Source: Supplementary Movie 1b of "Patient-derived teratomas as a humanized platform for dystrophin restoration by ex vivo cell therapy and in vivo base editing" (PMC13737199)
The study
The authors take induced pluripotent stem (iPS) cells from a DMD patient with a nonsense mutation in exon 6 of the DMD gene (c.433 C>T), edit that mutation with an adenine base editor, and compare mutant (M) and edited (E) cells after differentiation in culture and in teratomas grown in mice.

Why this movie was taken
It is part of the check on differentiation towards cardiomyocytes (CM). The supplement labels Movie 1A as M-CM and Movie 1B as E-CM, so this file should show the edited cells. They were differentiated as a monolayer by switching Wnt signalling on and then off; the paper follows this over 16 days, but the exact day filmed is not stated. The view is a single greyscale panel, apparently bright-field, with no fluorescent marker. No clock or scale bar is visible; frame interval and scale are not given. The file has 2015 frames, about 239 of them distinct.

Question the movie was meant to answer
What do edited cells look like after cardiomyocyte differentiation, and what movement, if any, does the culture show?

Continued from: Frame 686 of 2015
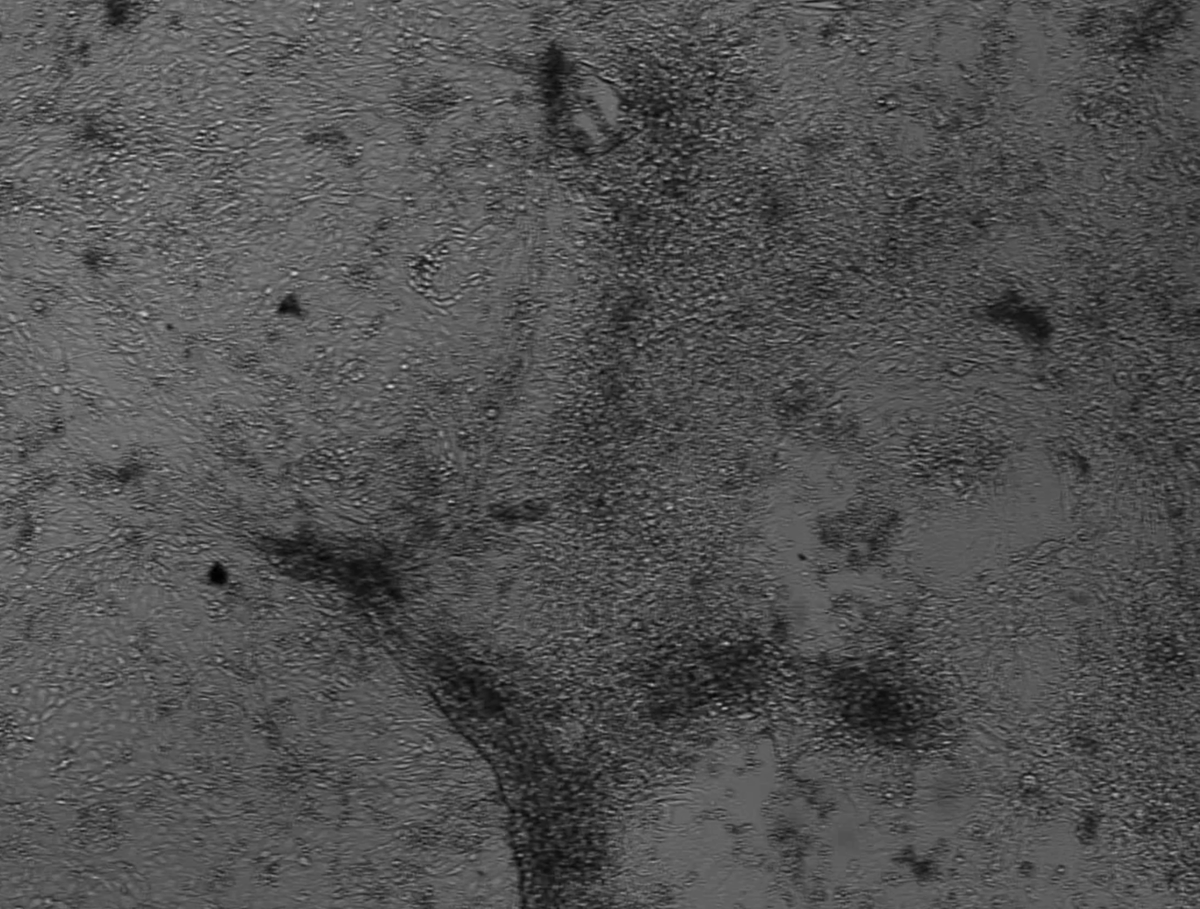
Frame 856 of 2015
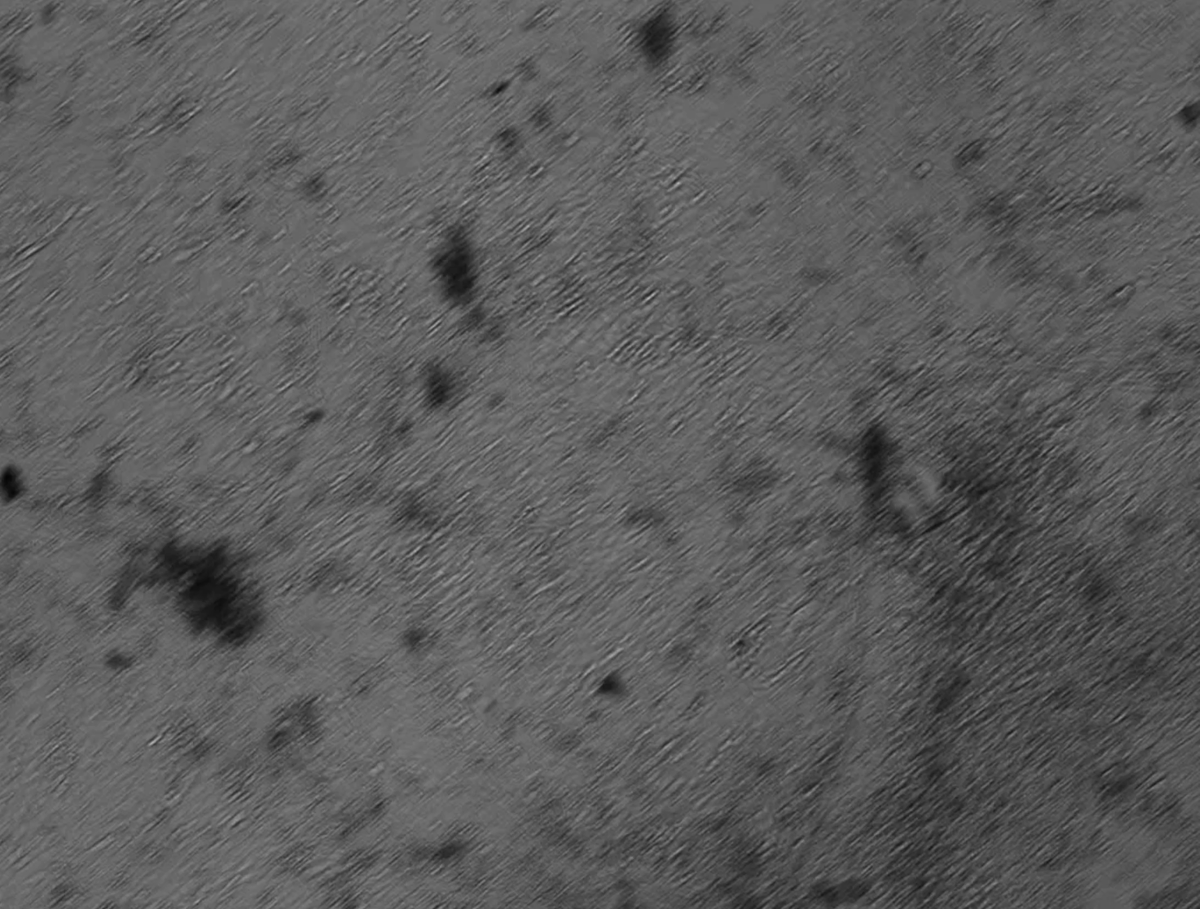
The edited tissue goes on beating while the stage is driven about. Between two stage moves, the sheet and cord are caught contracting and then relaxed by about frame 717, and after the next move the crowded tissue at the edge of the view slips back by about 8 µm (frames 829–841). Both fit the earlier cycle of about 120 frames, so the rhythm runs on through the moves that hide parts of it. Each drawn arrow points the way the culture next travels, and the long first one closely matches that move in length too, so these are probably the operator's drag commands. The final diagonal grain is motion blur, not cell alignment.

During the second recoil, the cord's frayed tip shifts by only about 1 µm and the broad sheet of spindle-shaped cells beyond it does not move. The pull therefore fades at the tip, where flatter, probably largely non-muscle cells are anchored to the dish. A large, ragged clump and scattered rounded cells suggest local piling-up or cell loss.

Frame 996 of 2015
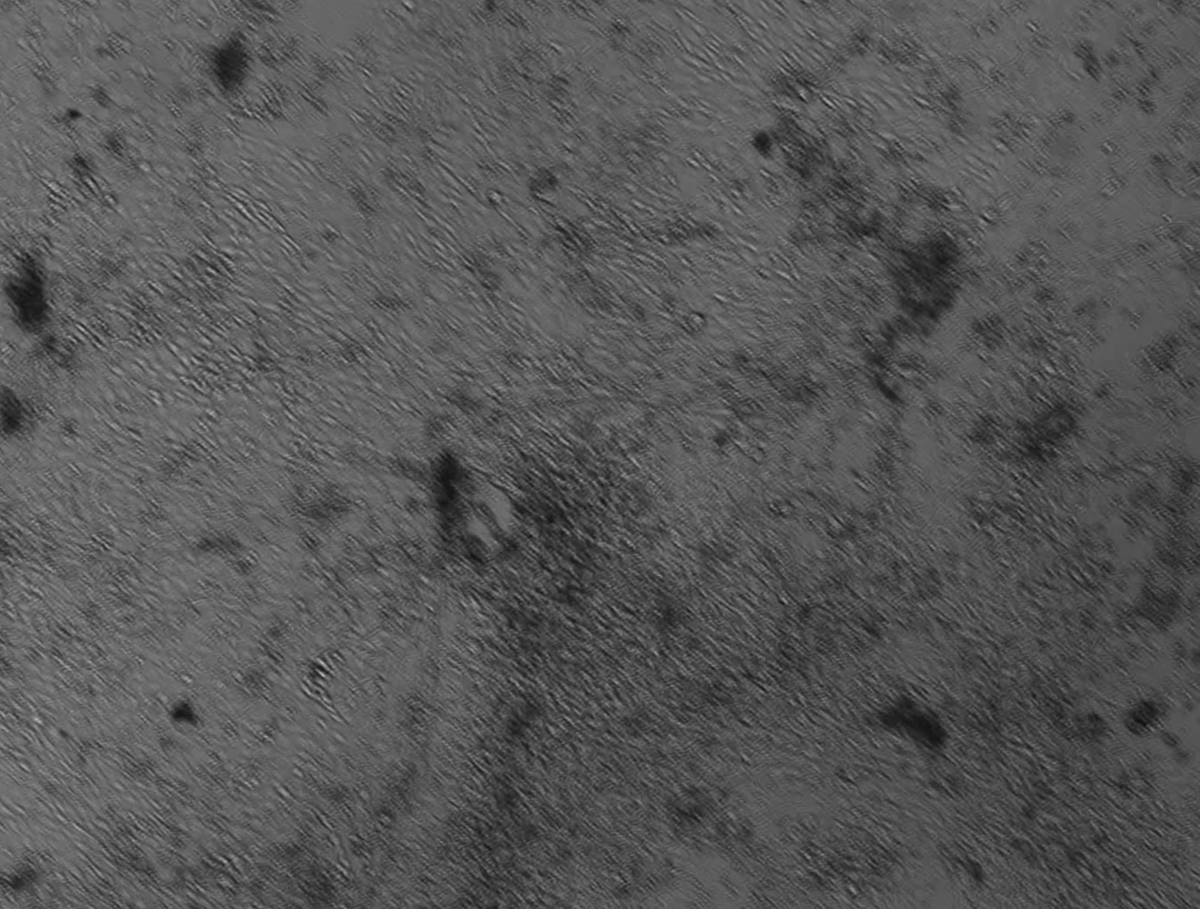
The edited tissue beats once while the dish is still (about frames 949–973). The crowded patch at the edge of the view pulls inward by about 9 µm and then relaxes, roughly 120 frames after the last beat. The stage carries everything together before and after this rest, and the fine grain at the end is motion blur.

This region holds a small gap at the edge of the crowded patch, with a dark clump on its far rim and elongated cells running away from it. The beat stretches and shears the gap: the rim beside the patch is dragged about 7 µm into it, while the clump on the opposite rim moves about 1 µm. Such gaps probably open where cells die or a tense sheet tears from the dish, and repeated pulling on one side could help to keep this one open. The thinner, nearly continuous sheet beyond it does not move, so it is either non-contractile or not coupled to the patch. Cell survival looks better there than in the earlier bare patches.

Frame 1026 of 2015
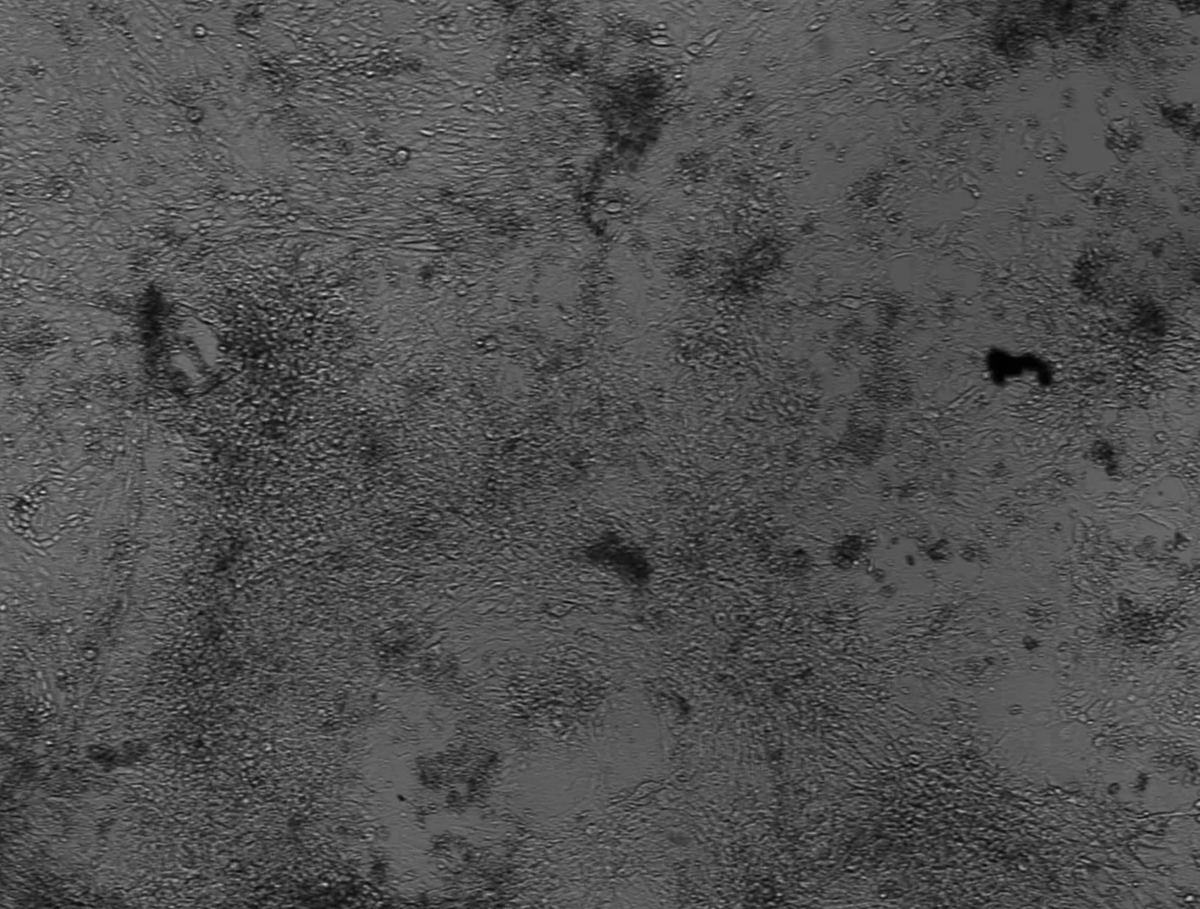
The stage is finishing its move: the gap, its crowded patch and the neighbouring clumps all travel together, fast at first and then slowing, and keep their spacing. No beat is visible, as expected so soon after the last one, which began near frame 949, although blur would hide a small twitch for most of the interval.

As the image sharpens, the crowded patch, which was seen to contract, resolves into short, compact cells packed tightly, while long, parallel strands run from the gap's rim along its border. These compact cells are probably the cardiomyocytes, perhaps mixed with fibroblast-like cells, since shape alone cannot separate them. Thin strands also span the gap, so it is probably a tear or retraction held by cells and matrix under tension.

Pale, almost featureless patches farther along, with scattered rounded cells and a very dark, compact clump, show that the near-continuous sheet noted earlier was only local. Cell loss or poor attachment probably remains patchy, though very flat cells could also look this smooth.

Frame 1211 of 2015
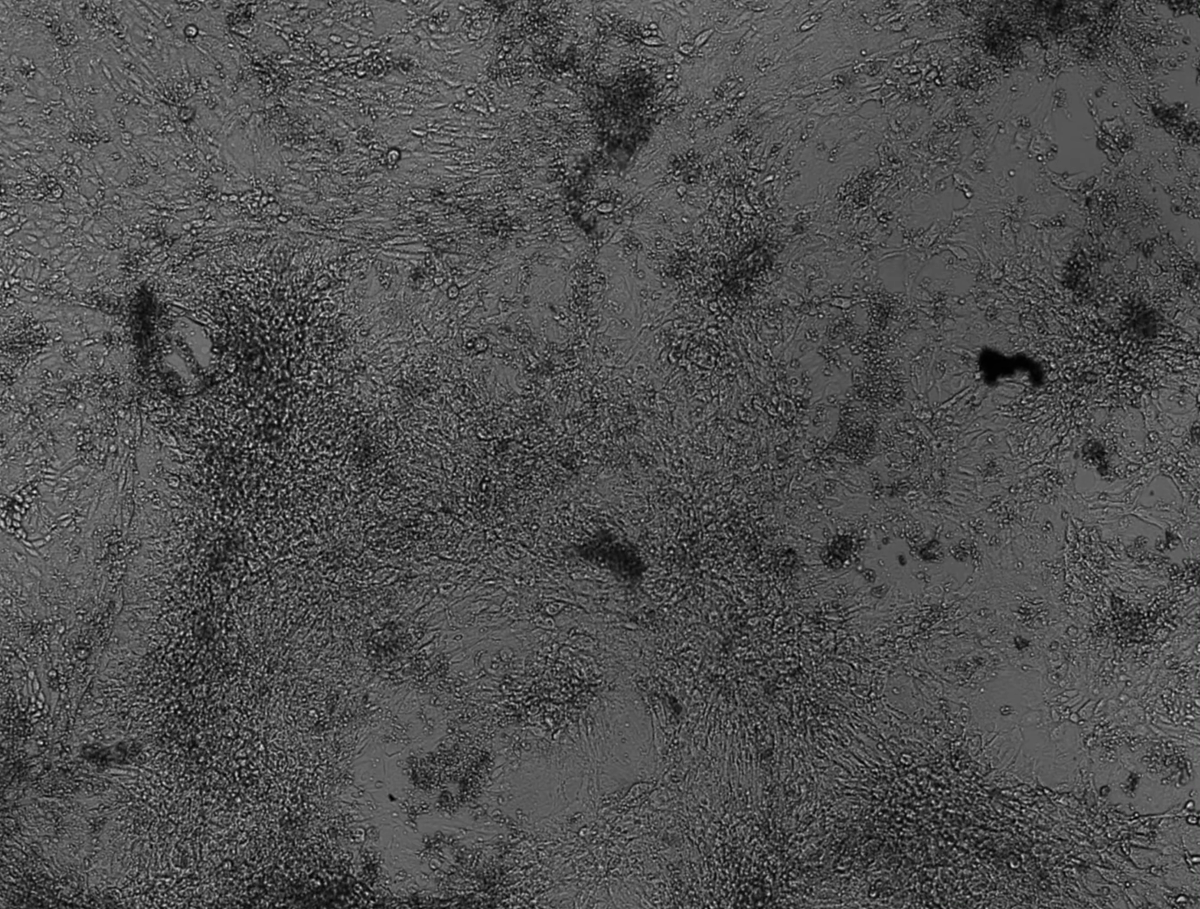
The edited tissue beats twice in this sharp rest, starting near frames 1069 and 1189. Each time the crowded patch beside the torn gap draws in by up to about 12 µm and relaxes, while the thin sheet on the far side stays still. The gap is loaded by every beat: its patch-side rim is pulled about 9 µm while the opposite rim moves about 1 µm, so the strands that span it are repeatedly stretched and released. The second beat is almost over at the end of the interval.

Contraction is not confined to the patch. Cells on the sparse side of the fan are drawn about 7 µm toward it, cells beside a smaller clump move about 6 µm, and even the very dark clump is tugged by about 3 µm, so it is attached. These foci shorten in the same beat although they lie up to a millimetre or more apart, which implies electrical coupling through the sheet. The convergence of elongated cells on them therefore probably reflects active pull as well as resting tension. Thin processes cross one pale patch, so some such areas are sparsely occupied rather than bare.

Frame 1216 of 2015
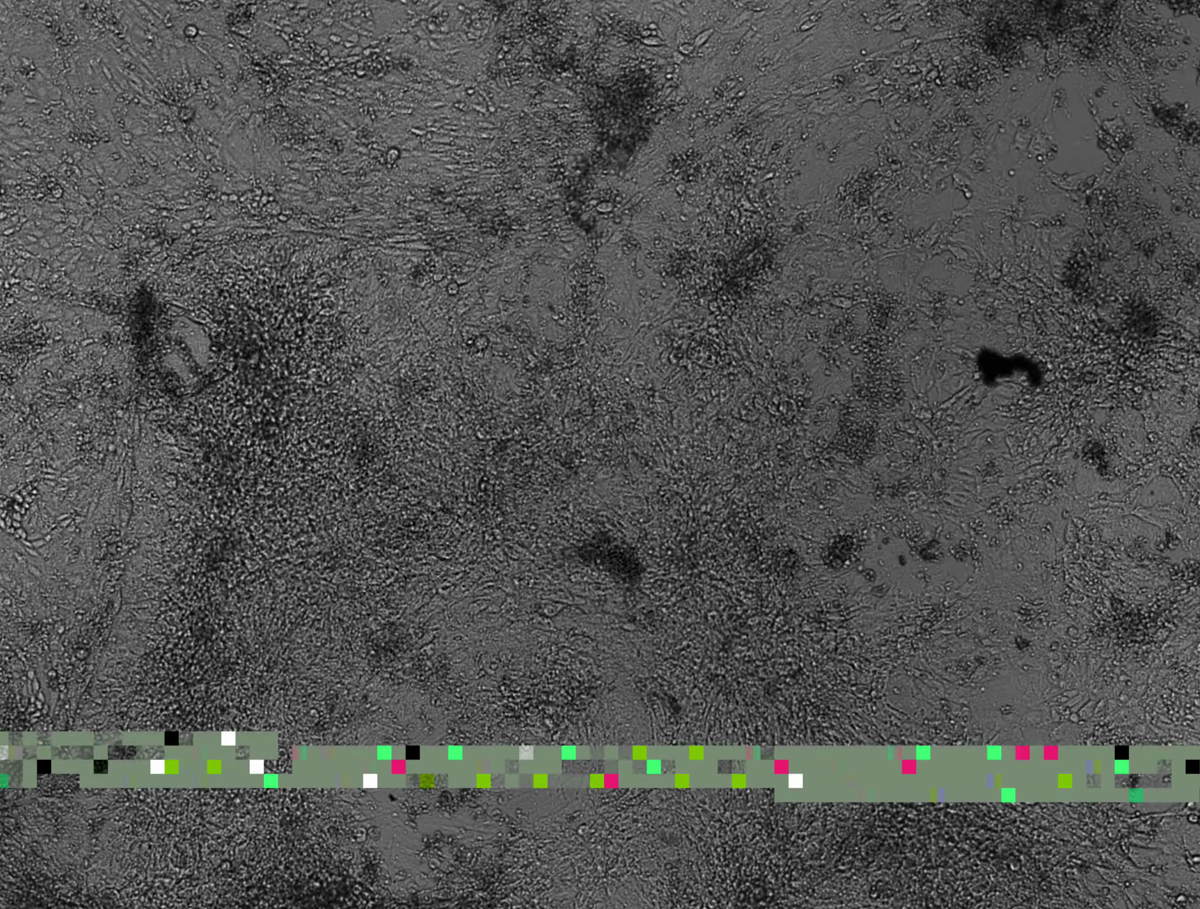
The edited tissue completes its relaxation from the beat that began near frame 1189. The crowded patch, still about 7 µm short of its resting position just before this interval, is within about 1 µm of it at the start of the interval and then stays put; the torn gap, the strands that span it and the cells running into the fan return with it. The recoil is fast and affects the foci that had contracted, not the still sheet beyond the gap, so it is elastic and muscular relaxation rather than a stage shift. Sarcomeres let go as cytosolic calcium falls, and stretched cells and matrix around them probably pull the tissue back.

Corrupted video now hides a strip of the culture, including the upper part of the fan and much of the ragged clump in the pale patch, so local movement there cannot be judged. The softening of cell edges is no larger than video compression would produce.

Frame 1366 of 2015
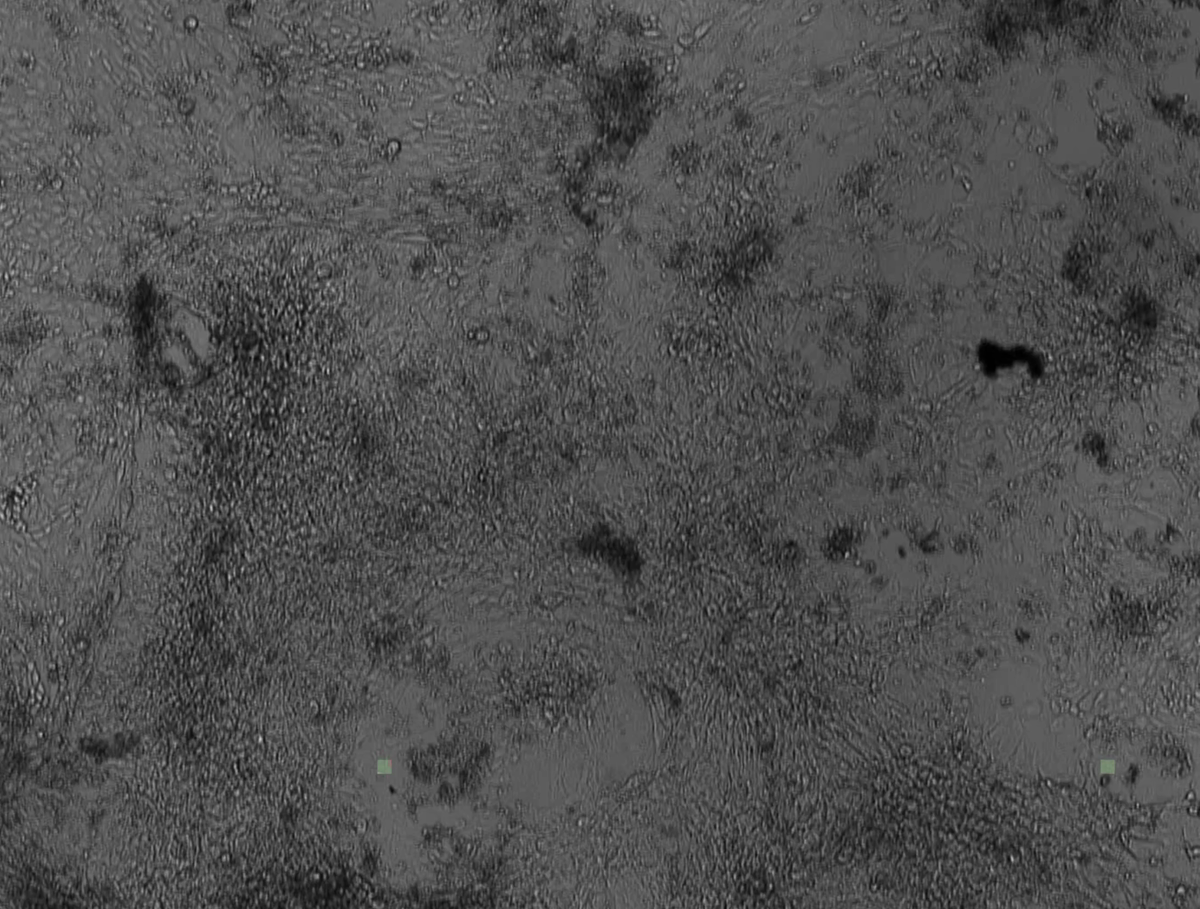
The edited tissue rests for about 90 frames and then beats once, from about frame 1309 to 1333, some 120 frames after the previous contraction began. The crowded patch again pulls in by about 11 µm, dragging the near rim of the torn gap about 8 µm while the far rim and the thin sheet beyond hardly move, and cells beside the fan are drawn about 6 µm toward it. Everything then returns to its place. Near-identical pattern, size and timing from beat to beat suggest that the same pacemaker and the same contractile cells are involved each time.

The culture finally shifts as a whole, clumps far apart moving together, as the stage starts to follow another drawn arrow; the vertical grain is motion blur, not cell realignment. The micrometre labels on these arrows put the field at about 2 mm across, so a contraction of ten micrometres is only a few image elements and easy to overlook. With the corruption nearly gone, the fan and its converging cells are visible again, as is the ragged clump in the pale patch.

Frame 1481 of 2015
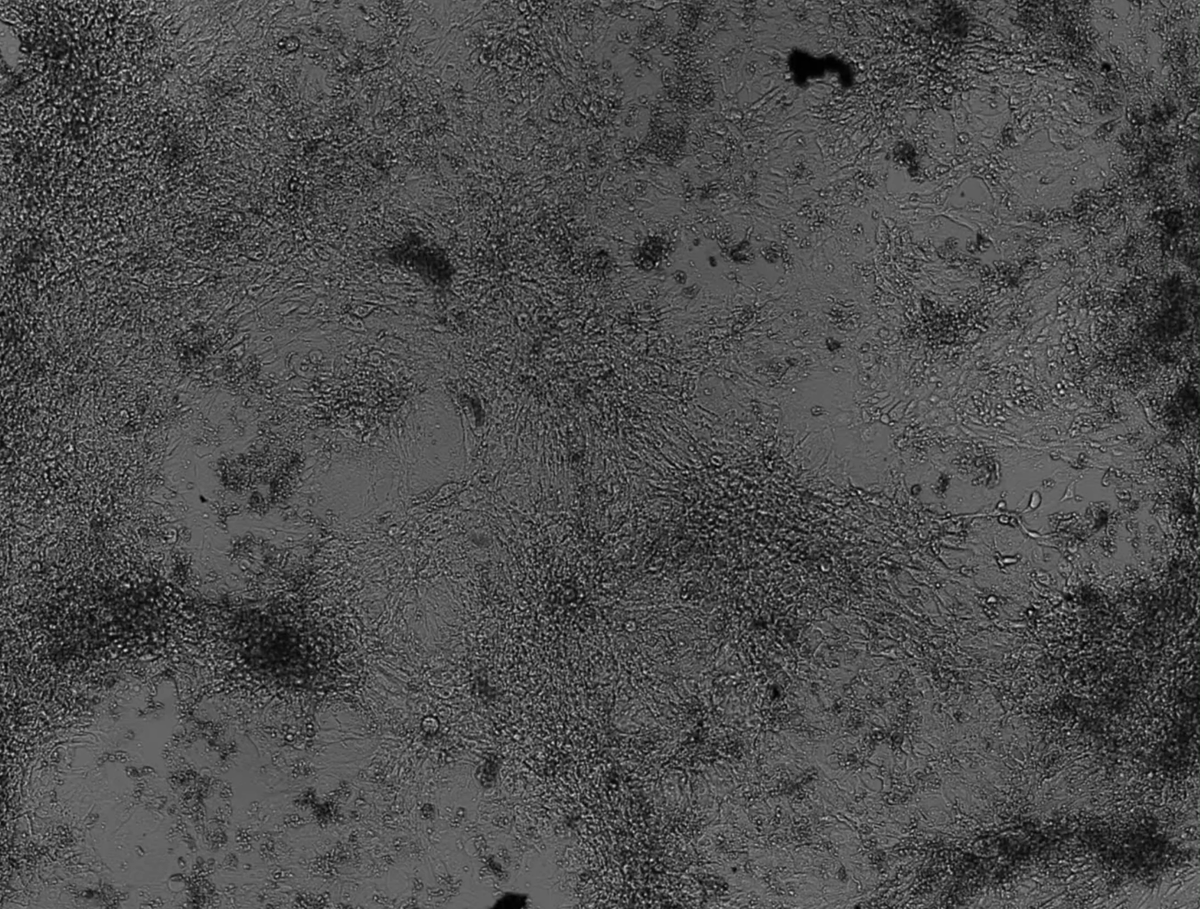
Two stage moves, separated by a short rest, return the view to the Y-shaped cord and paired nodes and then carry it past the fan. Just as the rest ends, about frame 1433, the edited tissue starts another beat: the crowded tissue and nodes begin to draw in by up to about 2 µm, in much the same pattern as earlier contractions, before the moving stage hides the remainder. The start falls about 120 frames after the last one, so the rhythm has held. Through the rest itself the cord's concave edge, its bridge and both nodes hold their outlines, as relaxed tissue should, and the cord still has the form described earlier, so repeated beating has not reshaped it.

Beyond the fan's tapering end lies another thick bank of tissue, with a sparse zone between them. Some refractile cells there have thin, branching processes, so they are probably attached and spreading rather than dying, perhaps fibroblast-like or neuron-like cells; shape alone cannot identify them.

